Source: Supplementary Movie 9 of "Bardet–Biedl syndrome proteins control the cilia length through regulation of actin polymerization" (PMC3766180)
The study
The authors use primary kidney cells from wild-type mice and mice lacking Bbs4 or Bbs6, among other models, to test whether BBS proteins affect the actin cytoskeleton, cell movement and cilia.

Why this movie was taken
It appears to belong to the micropipette aspiration set (Movies 7–10), which tests cell mechanics. Cells were trypsinised and a single suspended cell was held at the tip of a glass micropipette (inner diameter 6.5–7.5 µm) at 1 cm H2O, then suction was raised to at most 7 cm H2O. Greyscale should be actin-GFP, imaged by confocal; the pipette is not labelled. Whether this cell is wild-type or Bbs4 null is not stated in the file. The methods give one image every 1.63 s for 180 s, but the movie has only 28 frames, so its frame interval is uncertain. No clock or scale bar; scale uncertain.

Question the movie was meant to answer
How do the shape and the actin-GFP signal of a suspended cell behave over time under suction?

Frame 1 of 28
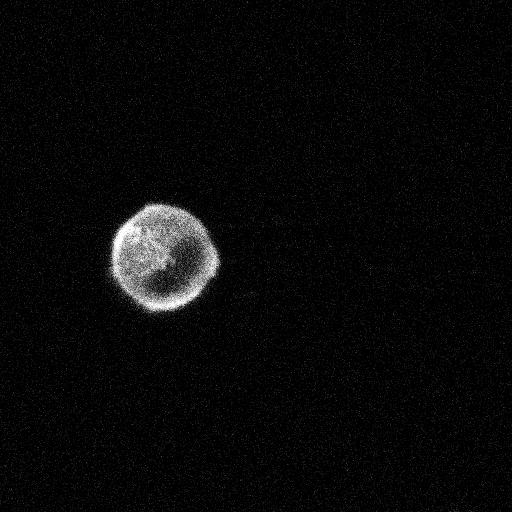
A trypsinised kidney cell has lost its adhesions and stress fibres no longer have anchors to pull on, so it rounds up under the tension of its actin cortex, a thin actomyosin meshwork tied to the plasma membrane by linkers such as ERM proteins. The actin-GFP reports this as a nearly continuous bright rim, uneven in strength, around a diffuse cytoplasmic signal that probably combines unpolymerised actin and fine filaments. The crescent-shaped region with little actin is probably the nucleus, displaced toward one side, though a large vacuole would look similar.

Suction will test how well this shell resists load. In other cells, a stiff, well-attached cortex allows only a short, slowly creeping tongue into the pipette, whereas a weak cortex or poor attachment lets the cell flow in or the membrane peel away as a bleb. Since the paper asks whether BBS proteins shape actin, the cortex is the obvious place for a mechanical defect to appear.

For now the cell is almost undeformed. A single blunt bulge on the side nearest the nucleus-like region, still lined by actin, probably marks the unlabelled pipette mouth under the holding pressure. The cortex there is bent but unbroken, and the cell's genotype is unknown.

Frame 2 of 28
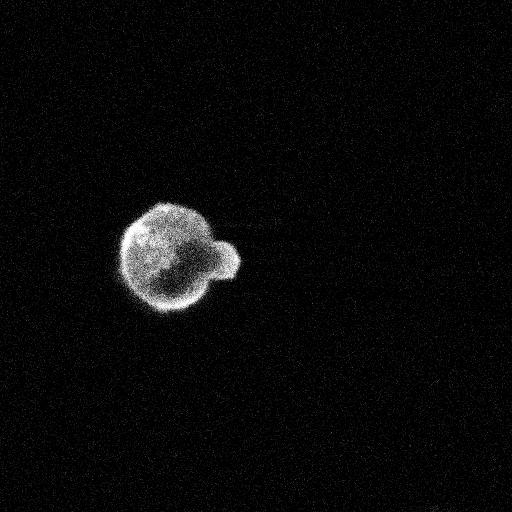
The cell has yielded to the suction, pushing a short, round-ended tongue into the pipette within one frame interval. A jump like this is probably the fast elastic response of cortex and cytoplasm, although the uncertain frame interval hides its speed. The body stays nearly round and shifts slightly toward the mouth, so deformation is concentrated at the opening.

Actin-GFP still lines the tip and fills much of the tongue, favouring cortex drawn in with the membrane over a bare bleb. Unpolymerised actin carried by cytoplasm could add to this signal, and the tongue's sides are less sharply lined. The actin-poor region now tapers into the neck, so the probable nucleus is deforming toward the pipette.

The tongue is already about one and a half times as long as its own radius, roughly 5 µm if its width equals the pipette bore. In liquid-like cells, suction that draws the cap past a hemisphere exceeds what cortical tension can balance, and inflow continues; an elastic cortex would instead stall.

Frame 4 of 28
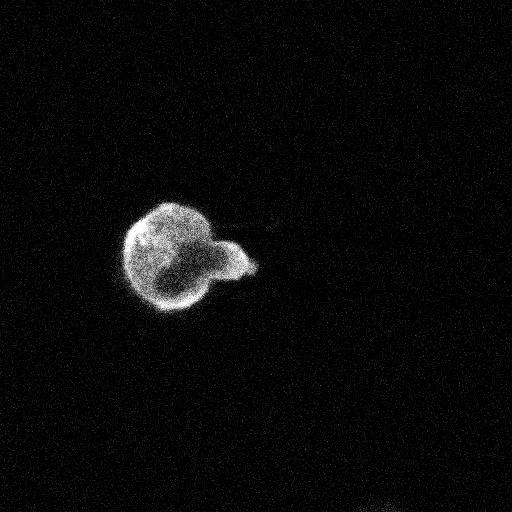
The tongue's leading cortex now appears to be giving way at one spot. After creeping forward slightly, the tongue puts out a small off-centre nub in the latest frame, while its cap narrows behind it. The nub holds dimmer actin-GFP and has no bright rim, whereas the cortical band along the adjacent flank stays bright up to its base. This suggests a young bleb: suction has probably torn the cortex locally or pulled the membrane off its linkers, and cytoplasm carrying unpolymerised actin has filled the pocket. A locally stretched, thinned cortex would look similar, and actin-GFP alone cannot show whether membrane has separated.

The actin-poor region extends further into the tongue, so the probable nucleus is still being drawn through the narrow mouth. The body remains rounded, with its far-side cortex intact, and moves slightly toward the pipette. In other cells, new blebs stop growing once actin and myosin rebuild a cortex beneath the membrane; no such rim is visible here yet.

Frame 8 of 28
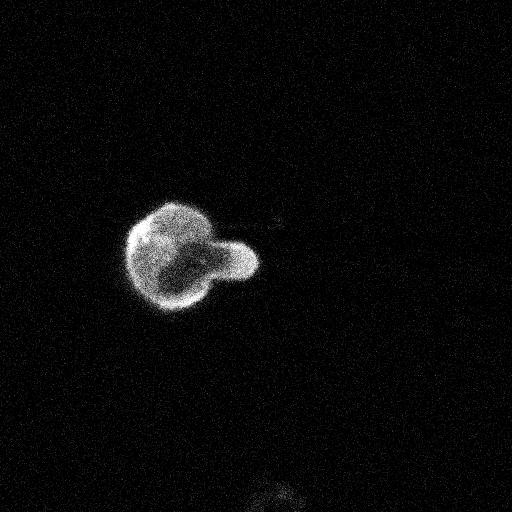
The tongue has evened out its front instead of blebbing further. The nub persists at first, then shrinks into the cap as the shoulders beside it move forward, leaving a smooth, rounded end by the latest frame. The foremost point barely advances, so the nub did not simply pull back: the tissue around it mostly caught up. Actin-GFP now fills the former nub region about as brightly as the rest of the cap. Probably actin reassembled beneath the bulging membrane while weakened cortex beside it yielded, sharing the load across the whole cap. The nub may also have slipped out of the confocal plane, and unpolymerised actin could supply some of the signal.

This weakens my earlier picture of a cortex giving way: any local failure stayed contained. The near-stalled front argues against free, liquid-like inflow for now, though the pressure at each frame is unknown. The body edges slightly toward the mouth, and the probable nucleus stays lodged through the neck, where it may add resistance.

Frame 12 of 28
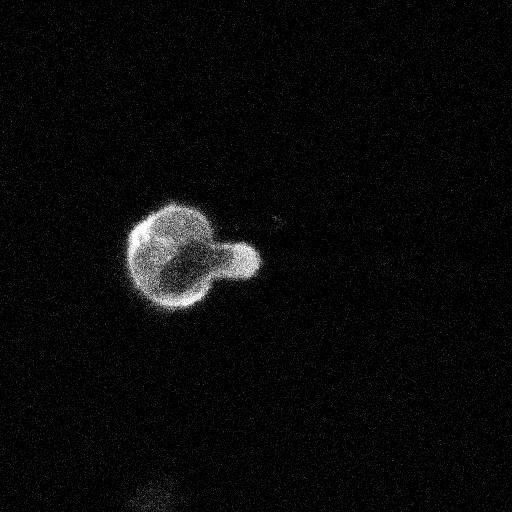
The cell has reached a near-steady balance with the suction. The body's rear edge and the tongue's tip shift forward by about the same small amount, so the tongue itself hardly lengthens, and the movement could be the whole cell settling or the pipette drifting rather than more cytoplasm flowing in. This strengthens the picture of a solid-like response: stretched cortex and cytoplasm, perhaps with the probable nucleus wedged in the neck, now resist about as strongly as the suction pulls. Very slow creep, or a pause between pressure steps, would look the same.

No new nub forms, and the tongue's cap stays rounded. Actin-GFP still fills the cap broadly without gathering into a sharp rim, so cortical rebuilding after the possible bleb remains unproven. The thick actin patches on the body's far side and flank persist, showing no obvious large-scale draining of cortex toward the pipette.

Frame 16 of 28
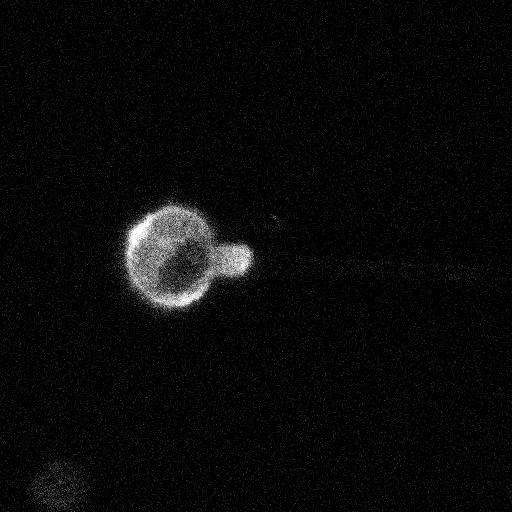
The probable nucleus appears to back out of the pipette, and the tongue then begins to shorten. The actin-poor region withdraws from the neck over several frames while the tip holds almost still. Only in the last step does the tip pull back clearly, by more than the slight rearward shift of the body, so pipette drift alone cannot explain it. Actin-GFP now reaches through the neck, probably as cytoplasm replaces the departing nucleus. However, the whole cell's outline has been softening as the confocal plane drifts off it, so part of the apparent exit could be the nucleus leaving the plane.

Nuclei are often stiff and elastic in other cells, so this one may be recovering its shape. The tongue's retreat could reflect reduced suction and elastic recoil, or myosin contracting a reinforced cortex; the unrecorded pressure leaves both open. The cap shows no sharper actin rim, but in this softened view a thin reinforced rim would be hard to see, so its absence says little.

My idea that the nucleus wedged in the neck restrained the tongue is weakened, because its apparent exit brought no further inflow.

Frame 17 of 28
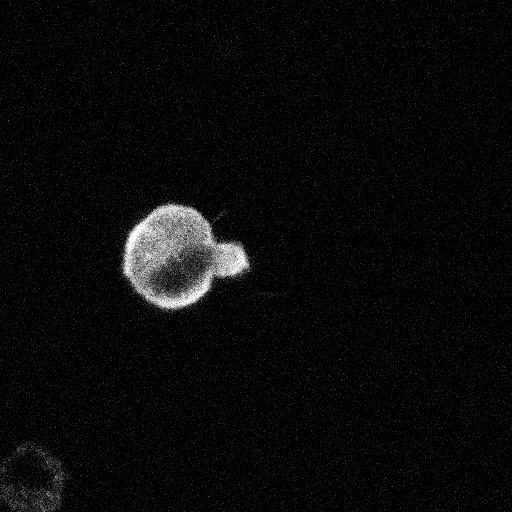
The tongue keeps shortening, and its front is now slanted and angular with one pointed corner. The pipette mouth and the body's rear edge hardly move, so this is retraction of the tongue rather than the whole cell easing out. Membrane over fluid cytoplasm under suction should bulge smoothly, so the corner suggests that the cap has a solid actin shell, perhaps folding as its area shrinks or pulled unevenly by myosin. Local adhesion to the glass could also hold the point back.

The confocal plane returns to the cell in this step: the body's rim turns crisp, a passing cell changes from a blur to a ring, and actin-GFP brightens in the body by about as much as in the tongue's front. The brighter front is therefore no evidence of new cortical actin, and the corner may have been partly hidden before. The probable nucleus borders the neck with a longer outline, yet actin-GFP still fills the base of the tongue in this sharper view, which supports the nucleus having really left it. Reduced suction and active contraction both remain possible.

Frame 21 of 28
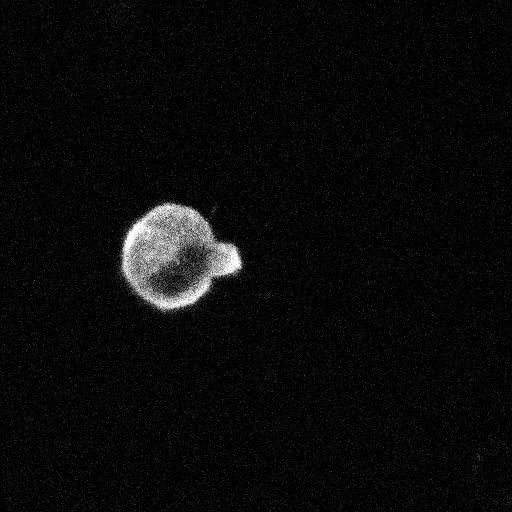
The tongue keeps retracting while actin becomes more concentrated in its cap. The tip withdraws gradually, more slowly toward the end, and several times farther than the body shifts back, so the tongue is truly shortening. Actin-GFP in the cap rises modestly, by at least 5–8%, while the body's signal and rim stay constant and equally sharp, so neither focus nor overall brightening explains it. The tongue's base does not dim to match; its signal simply grades down toward the neck. The tongue as a whole loses actin-GFP as it shrinks.

Actin may be assembling or being gathered at the cap, where myosin could contract it; in other cells, blebs retract this way. Equally, the existing shell may be compacting as its area falls, either under contraction or by passive folding after suction drops. The small gain cannot separate these, since pressure and myosin are not shown. The probable nucleus still reaches the neck without clearly re-entering the tongue.

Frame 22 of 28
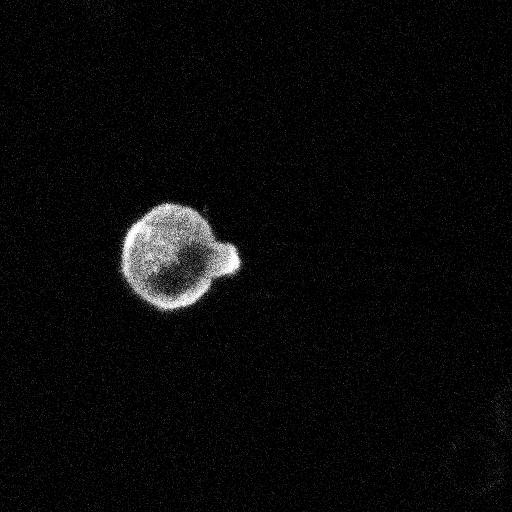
The tongue is still shortening, but only slightly, and its actin-rich cap is rounding off. The tip draws back a little while the body's rear edge and the neck stay put, so this small step is shortening of the tongue rather than the cell easing out of the pipette. The pointed corner pulls in most, leaving a blunter front with its apex nearer the middle.

Actin-GFP remains concentrated across that front, grading down toward the dimmer base. The cap therefore keeps its dense actin while it changes shape, as expected if a contractile or elastic network is evening out its tension. Myosin-driven contraction would fit, but so would passive recoil of a folded shell under falling suction. The corner's retreat makes lasting adhesion to the glass a less likely reason for the earlier point.

The probable nucleus still borders the neck, with no clear new movement.

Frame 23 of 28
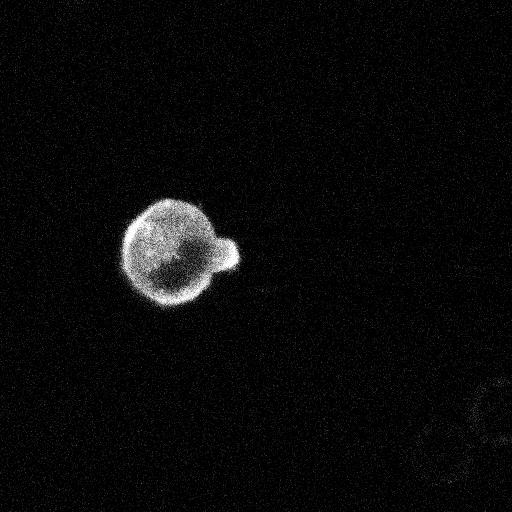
The tongue has almost stopped shortening, so the cell has probably reached a new near-balance between the suction and the pull of its cortex. Body, neck and tongue move sideways together by about the same amount, which points to drift of the pipette or stage rather than a cell response. Along the tongue's axis, the tip and the body's rear edge hardly move.

The cap does finish smoothing: its shoulder rounds off, leaving a nearly even dome. Actin-GFP stays dense across that dome and fades toward the base, with no clear further gain. The actin network therefore keeps its local enrichment while the remaining unevenness in its shape relaxes. A reinforced, contractile cortex that now matches the load would fit, and so would a passive shell at the end of its recoil after suction fell; one quiet step cannot separate them. The probable nucleus stays beside the neck, unchanged.

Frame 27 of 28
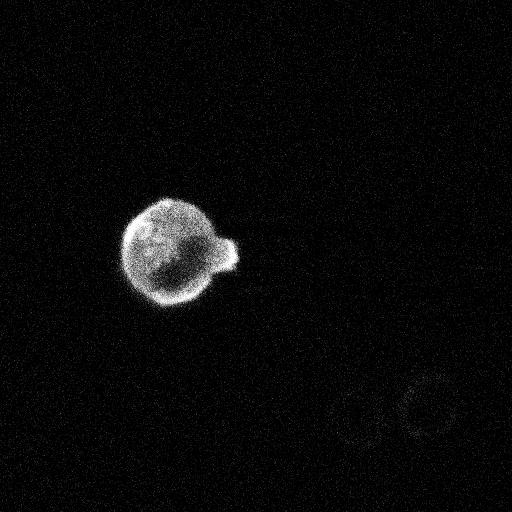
The cell stays close to mechanical balance, with the tongue's length almost constant and only its actin-rich cap still changing shape. The tip draws back very slightly while the body's rear edge and the neck barely move, so any remaining shortening is slow creep. The even dome seen earlier does not last: the front flattens and becomes angular again, with a shoulder and a low corner. My note that the cap had finished smoothing was therefore premature.

Actin-GFP remains concentrated in a band along this front and dimmer toward the base. A flattened, cornered front under suction fits a solid actin shell, either pulled unevenly by myosin or buckling passively as its area shrinks. Faint neighbouring cells drift past while this one stays in place, so the pipette probably still holds it. Some suction may therefore remain, although sticking to the glass could also hold it. The probable nucleus remains beside the neck, unchanged.

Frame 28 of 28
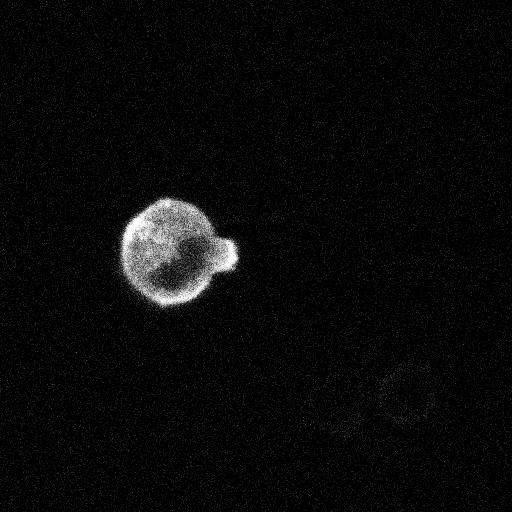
The cell ends the movie still holding its short tongue at near balance: body, neck and tip keep their positions within about the flicker between frames, and the front stays angular with its low corner. Actin-GFP remains densest in the band across the cap. The tongue's flank on the corner side looks slightly dimmer, but one noisy frame cannot show that actin is moving. The probable nucleus stays beside the neck, while a faint neighbouring cell drifts on, so this cell is still being held.

Over the whole movie, the cell yielded quickly, stalled, then withdrew a little under half of its tongue while actin became modestly denser at the tip. This is not the continued inflow expected of a liquid-like cell. The persistent cap could be a cortex reinforced at the loaded site and pulled back by myosin, or a shell compacted as it recoiled after suction fell. Without the pressure record neither is favoured, and with the genotype unknown, none of this can be credited to BBS4.

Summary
A suspended cell resists suction mainly through its cortex, an actomyosin shell tied to the membrane, with help from cytoplasm and nucleus. The movie has no clock; all four aspiration movies (7–10) have 28 frames, which fits every fourth image of the stated 180 s recording, about 6.5 s apart, but this is inferred. At frame 1, actin-GFP outlines a round cell with one small bulge. By frame 2 a tongue about one and a half radii long has entered the pipette. A small nub appears at its tip by frame 4, possibly a local cortical failure, and merges into a smooth cap by frame 8, with the probable nucleus drawn into the neck. The tongue hardly lengthens through frame 15. The nucleus appears to withdraw over frames 12–16, and from frame 16 the tongue shortens, by about 40% at frame 22 and 45% at the end. Actin-GFP becomes modestly denser at its blunt, often angular cap. From frames 23 to 28 the cell stays near balance. Contraction of the cortex and reduced suction could each drive the retraction.

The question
Partly answered. The movie clearly shows rapid entry (frames 1–2), a near-stall with actin spread broadly through the cap (8–15), shortening (16–22), and a persistent short tongue with a dense actin cap (22–28). Movie 10 is the transmitted-light view of this same cell: it shows the pipette mouth staying put along the tongue's axis, so the retraction is real. The body stays rounded with a continuous cortex, and no lasting bare bleb or runaway inflow appears. That argues for a cell able to hold its shape, at least at the suction applied. One caution is focus: the confocal plane drifts off the cell up to frame 16 and returns at frame 17, so brightness cannot be compared across that step. The cause of retraction is unresolved because pressure and myosin were not recorded, and actin-GFP cannot separate filaments from unpolymerised actin. The cell in Movies 7–8 also begins retracting between frames 15 and 16, which raises the possibility of a shared pressure change. Against that, a few chondrocytes retracted after a step in suction in another study (PMC4769095). One cell of unknown genotype says nothing about BBS4.

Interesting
First, actin becomes denser at the cap during retraction (frames 17–22) and the enrichment persists. The gain is modest, at least 5–10% with body signal and focus steady, and the brightest cap pixels are saturated, so it may be underestimated. It could be force-triggered assembly, or compaction of a shrinking shell. The cell of Movie 7 retracts without such a gain, so enrichment may not be needed for retraction. Recording pressure with membrane and myosin markers, then adding blebbistatin or latrunculin, would help separate these.

Second, the probable nucleus leaves the neck at about the time the tongue starts to shorten (frames 12–16), and the tongue's base stays filled with actin-GFP once focus returns. Nuclear elasticity or cytoskeletal pulling could expel it. Confidence is moderate, because focus drift blurs the timing. A DNA dye with z-stacks, and lamin A/C depletion, would test this.

Third, the early nub disappears without growing (frames 4–8), suggesting that cortical damage was contained and perhaps repaired. In aspirated chondrocytes, the leading cortex often broke down or blebbed and was then rebuilt (PMC3439462). Confidence is low: the nub could have left the focal plane, and transmitted light shows a mark at that spot in the pipette before the tongue arrives, so the tip may have met something on the glass. Fast imaging of membrane, ezrin and an F-actin probe would show whether membrane detaches and cortex rebuilds. Comparing nub frequency in wild-type and Bbs4-null cells would test BBS4's involvement.

